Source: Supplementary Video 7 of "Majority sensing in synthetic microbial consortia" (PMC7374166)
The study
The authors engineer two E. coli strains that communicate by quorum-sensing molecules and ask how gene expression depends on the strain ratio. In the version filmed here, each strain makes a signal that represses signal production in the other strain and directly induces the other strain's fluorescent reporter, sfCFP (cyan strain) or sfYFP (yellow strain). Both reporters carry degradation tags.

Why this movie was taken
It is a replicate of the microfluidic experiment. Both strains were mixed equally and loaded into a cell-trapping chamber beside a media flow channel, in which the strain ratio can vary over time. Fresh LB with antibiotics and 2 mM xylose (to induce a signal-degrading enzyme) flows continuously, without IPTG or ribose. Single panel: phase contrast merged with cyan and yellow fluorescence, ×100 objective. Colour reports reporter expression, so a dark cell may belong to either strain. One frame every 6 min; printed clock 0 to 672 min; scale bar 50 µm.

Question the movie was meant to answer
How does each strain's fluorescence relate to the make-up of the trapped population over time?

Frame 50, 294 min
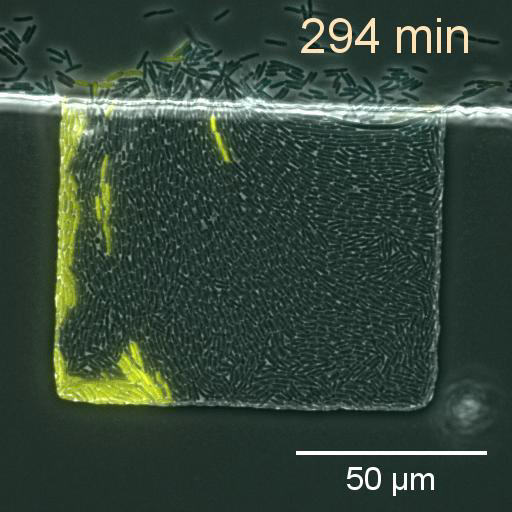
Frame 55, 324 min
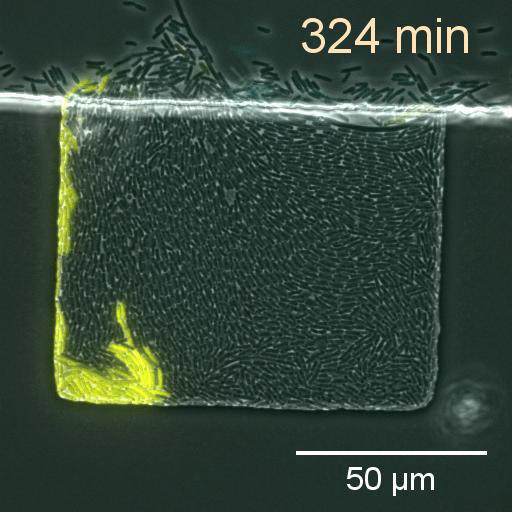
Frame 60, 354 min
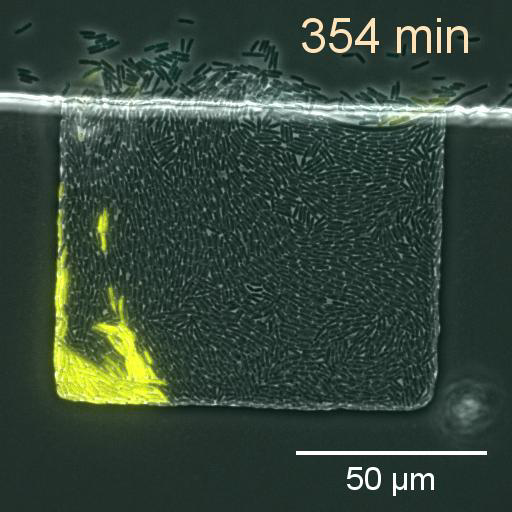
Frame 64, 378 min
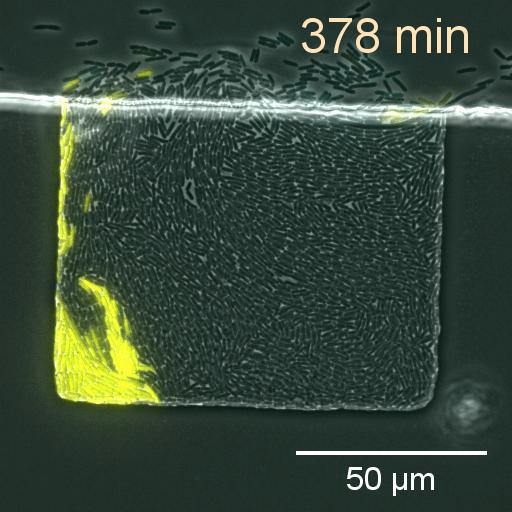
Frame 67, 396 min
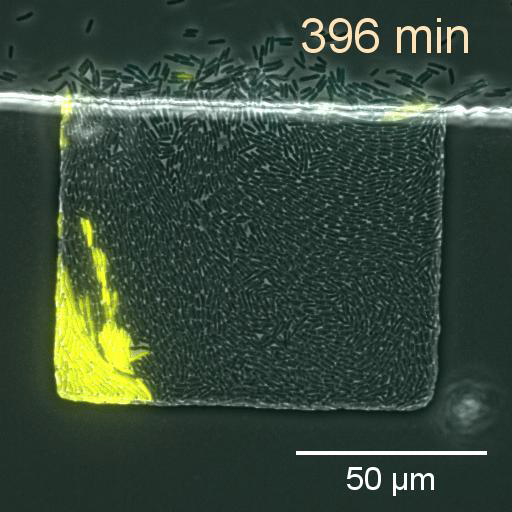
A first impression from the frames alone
A dim sfYFP-positive group lodges at the far mouth corner for more than two hours, and the notes miss it. Seen: from about 294-306 min to about 438 min, a small sfYFP-positive group sits at the mouth on the side opposite the reservoir. It stays in nearly the same place while neighbours wash away, and looks clearly dimmer than yellow cells in the trap at the same times. Known: cells at the mouth are bathed by fresh medium. Inference: expelled yellow cells, which trail along the channel in this direction, may have lodged behind the filament and kept dividing there. Their lower sfYFP would then report less majority signal at the mouth. This would be a refuge outside the trap, a possible reseeding route, and a local sensor of the signal gradient. Focus and edge glare could also lower their apparent brightness.

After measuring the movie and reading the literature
Dim minority cells persist behind one long cell
In one small growth chamber, a few bacteria of the rarer strain stayed for about three hours at the exit behind a single very long cell, glowing more weakly than relatives elsewhere; where they came from and why they are dim could not be settled.

Two tests that the mechanism needs could not be run: single-cell tracking (6 min frames) and raw sfYFP with growth rates. Two others came out against my first reading: the earliest signal in the pocket is not above a control strip, and cells at the mouth are not reliably dim in the replicates.

What stands is one event in one movie. A small yellow group sits at the mouth corner far from the yellow reservoir. It is detected in 39 of 39 frames from 36 to 74, clearly above control from frame 44, giving about 3 h (258-438 min). It stays within about 22 px, or 6 um, along the mouth, brightens, then shrinks and is gone at 444 min without a splice. The first reader's observation is therefore right.

It is also truly dim until about 360 min. Lone yellow lineages in the same glare peak at 78-185 when the group peaks at 11-26, in 3 of 3 frames where both exist. Adding lone-lineage signal to the glare at or beside the group's site returns far brighter values in 11 of 11 frames. By 390 min the gap is less than twofold.

A long filament lies across this part of the mouth before yellow appears, and the group lies on its channel side. When the filament is squeezed out, the group goes. This fits shelter by the filament, but cause is inferred from a single coincidence, and groups in Videos 2 and 6 stay at the mouth without an evident filament. Whether the cells were dark residents or entered from the channel is open. No yellow recolonises the right side in 39 of 39 later frames, so a reseeding route is not supported.

Why the group is dim is untested. Yellow expression needs the cyan strain's signal, and an open pocket in fresh medium could lose it. But mouth cells fall below 0.8 of deep cells in only 24 of 74 comparable frames in this movie, 54 of 77 in Video 8, 22 of 70 in Video 6 and 15 of 39 in Video 2, where 16 are brighter than 1.2. Late induction or growth dilution fit equally well.

The paper plots whole-trap averages and mentions neither the filament nor the group in the passages and figures read. The nearest paper opened, PMC8489724, models lineage anchoring and cell length in open traps. What is new is one example of persistence behind a filament: of modest interest, a lead for replicate traps.

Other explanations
1. Expelled cells lodged behind the filament (first reader): about 0.35. For: yellow cells pass at frames 31-34, two with a signal at the line. Against: images suggest first yellow against the filament inside the trap, but this is not above control.
2. Succession of unrelated cells: about 0.1. Against: stable centroid and gradual brightening; not excluded cell by cell. Likely for some yellow above the line.
3. Glare/clipping as main cause of dimness: about 0.05; failed in 3 of 3 and 11 of 11 frames, but contributes in rows 104-112.
4. Late induction or dilution by growth instead of less signal: about 0.4; needs raw sfYFP and growth rates, not available.
5. Focus (10 um channel versus 1.5 um trap): possible for cells above the line; not measurable here. About 0.1.
6. Reservoir blur inflating the reference: possible; lone lineages are also bright.

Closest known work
Nearest opened: PMC8489724 (passages), simulated two-strain open trap where lineage fate follows the anchoring mother-cell position and cell length alters order; flow at the boundary ignored. Same mechanics; differs in having no single filament across the mouth and no dim pocket.
PMC13674858 (passages): simulated open microchannels, cells near open ends usually expelled. Here a group stays about 3 h.
PMC7228966 (passages): receiver expression falls with distance from sender. Same signalling principle; other geometry, no mouth.
PMC10718426 (abstract opening only): expulsion from channel ends.
Alnahhas 2019, cited by the authors, not found or read.
Left as new: one instance of minority cells persisting, dim, behind a filament.

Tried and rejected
Fixed threshold missed the group except at frames 60-74; replaced. First injection test used sites away from the group (x 200-300); repeated at the site. Onset at 198 min inside the pocket: not above control, withdrawn. My earlier statement that late SV6 mouth groups match deep cells had no deep yellow to compare in the sampled frames 85-112, withdrawn. My earlier SV8 range was wrong: sampled mouth p90 is 67-148 versus 118-200 deep (7 of 7 frames lower). Reseeding: none in 39 of 39 frames. Splice: rejected. Literature searches 22-25, 30-33, 39 gave no direct match (titles and abstracts only).

